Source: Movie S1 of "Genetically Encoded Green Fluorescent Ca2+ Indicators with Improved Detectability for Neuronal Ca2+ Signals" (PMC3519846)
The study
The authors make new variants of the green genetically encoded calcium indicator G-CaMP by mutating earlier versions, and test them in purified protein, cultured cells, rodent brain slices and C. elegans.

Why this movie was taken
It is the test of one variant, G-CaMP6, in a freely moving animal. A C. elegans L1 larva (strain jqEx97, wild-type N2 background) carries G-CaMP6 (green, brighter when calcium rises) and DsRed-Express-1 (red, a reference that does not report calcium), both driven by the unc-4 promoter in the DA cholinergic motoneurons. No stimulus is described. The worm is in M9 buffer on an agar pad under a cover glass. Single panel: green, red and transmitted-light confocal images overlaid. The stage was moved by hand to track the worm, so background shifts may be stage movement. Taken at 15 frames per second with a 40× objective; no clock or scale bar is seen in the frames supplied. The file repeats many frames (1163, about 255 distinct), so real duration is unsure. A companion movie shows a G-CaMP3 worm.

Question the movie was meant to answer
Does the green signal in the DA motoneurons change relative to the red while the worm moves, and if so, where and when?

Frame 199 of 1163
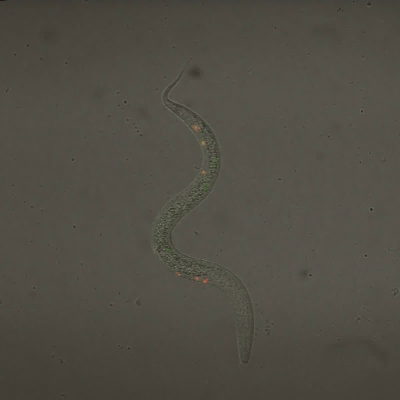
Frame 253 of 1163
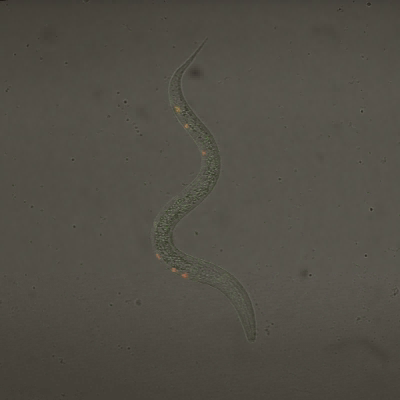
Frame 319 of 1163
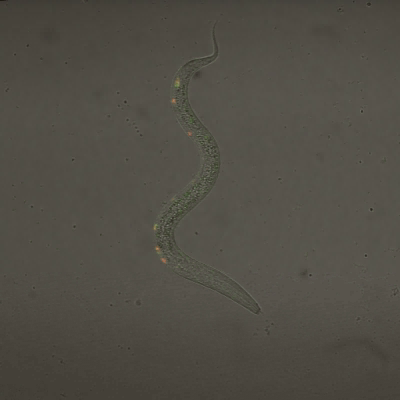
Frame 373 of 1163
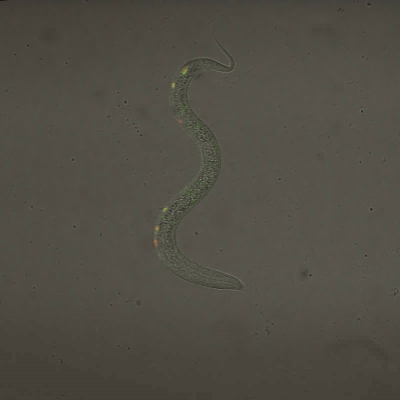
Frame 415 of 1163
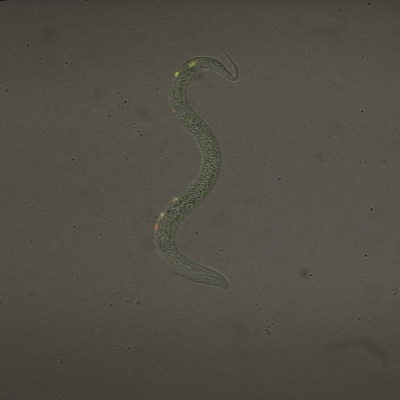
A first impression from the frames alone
DA calcium rises as one slow wave during reversal and decays during forward crawling. Seen: five somata go from DsRed-dominated (frames 10-199) to G-CaMP6-rich (about 520-600) while the worm backs up. They return toward DsRed-dominated after it crawls forward. DsRed stays roughly steady, so bleaching or focus alone does not explain the change. Established: DA neurons are recruited for backward movement. Inference: the ratio reports recruitment by a reversal command. This is the direct answer to the movie's question, but it rests on one reversal in one worm.

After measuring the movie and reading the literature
Backing-up neurons light up in turn
In one crawling baby worm, five of six labelled motor neurons show a large, slow, staggered calcium rise while it backs up and a fall as it goes forward; whether each cell waits for its own stretch of body to bend dorsally, or simply responds late to backing up, this movie cannot settle.

DA motoneurons excite dorsal muscle and serve backward crawling (established). The first reader saw their calcium rise as one slow wave in a reversal and decay in forward crawling. First, what went against a stronger reading: tests in this movie do not separate a bend-gated response from a delayed response to backing up, and no green control or AVA-silenced animal exists here.

What is seen: in five of six tracked somata the green/red ratio climbs to give a dR/R of 3.2-4.5 and then falls back; the foremost cell rises too, by 1.4. Green carries the change; red does not rise with it, and the surrounding body stays nearly level. The worm crawls forward to about frame 83, backward to 571, then forward. So the rise during reversal and fall in forward motion are real, for one reversal in one worm.

The wave is not single. Onsets are staggered over seconds, tail-to-head within each cluster, with the clusters overlapping. Onset order resembles the order in which segments turn dorsal, but with so few cells this is not significant (exact p 0.083 for five cells, 0.136 for six).

Five of five strong cells climb when backing up with a dorsal bend, stay near flat when backing up with a ventral bend, and fall in forward motion even where the bend is dorsal. A cell's own bend fits best in three of six cells, all in the tail. Yet given a free delay, reversal alone equals or beats the gated model in three of six, and cell A3 stays high through a ventral bend.

In movie S2, another worm with G-CaMP3, DA7 loses 58% of its rise while still moving backward with its segment ventrally bent, and stays at baseline in a dorsal bend during forward motion. That favours a gate, but it is one cell and one event, and backward speed was also lower by then.

I put the bend-gated explanation at 50% and delayed or speed-scaled reversal drive at 38%. Cause, AVA input and the order of bend and calcium are untested.

The source paper plots one DA7 hump per sensor, without direction, bend or other cells in the passages and figure read. DA4 following dorsal bends in adults is known, with A-type activity in forward motion as well; DA7 activity in reversals of ablated animals is known; higher A-type activity in backward movement is cited as prior work. What remains is a larval, multi-cell example of a known kind.

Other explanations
1) Delayed or speed-scaled reversal drive without a bend gate (nearest to the reader's reading), 0.38. For: delayed reversal fits R2 0.88-0.97; ties or wins in 3 of 6 cells. Against: it needs a different delay in each cell (0-3.0 s), is worse in T2, T3 and A2, and S2 DA7 falls while still backing up. 2) Local dorsal bend regardless of direction, 0.08. For: T3 R2 0.92. Against: worse than the gate in 6 of 6 cells without delay; T1-T3 stay dorsally bent into forward crawling (to 1087, 1055, 907) while the ratio falls; S2 DA7 is 0.46-0.53 in a dorsal bend during forward motion, 891-981. 3) Focus, motion, bleaching or display artefact, 0.04. For: no green control; compressed overlay. Against: red and surrounding green do not rise with the ratio, staggered cells, recovery, a second worm with another sensor; a GFP control in another study's motor neurons did not follow bends. Slow clearance of calcium or indicator may prolong the fall and is not separable here.

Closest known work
Nearest: PMC3182168 (opened; Faumont 2011). Adult, freely moving: DA4 oscillates in phase with dorsal bends; GFP control flat. Same: dorsal phase of a DA neuron. Differs: adult, few cells at once, and A-type neurons oscillated in forward motion too. PMC5780044 (opened; Gao 2018): DA7 active in anti-phase to VA10/VA11 in reversing animals after premotor and B-type neurons were ablated; A-type neurons as local oscillators. Differs: ablated animals, posterior cluster. PMC6173582 (opened): states that A-type activity is higher in backward movement, citing Haspel 2010, Kawano 2011 and Qi 2013 (not opened; not returned by my searches). Left as new: simultaneous staggered rises in tail and anterior DA-labelled cells of one intact L1, with no rise in 5 of 5 cells during forward dorsal bends.

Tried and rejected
Bleaching or focus as the cause. Silent foremost cell. One tail-to-head wave over the whole body (A3 rises as early as T1). Dorsal bend alone; ventral bend (R2 about 0). My own first p value of 0.037 was an approximation; the exact test is 0.083. My first comparison gave the gate an unfair advantage because reversal had no delay; with a delay the advantage shrinks to 3 of 6 cells. Automatic linking in S2 failed after stage jumps; DA7 was re-identified frame by frame. S2 curvature at 405-441 is unreliable (branched skeleton), and S2 displacement for 381-405 is discarded because a stage jump was missed.

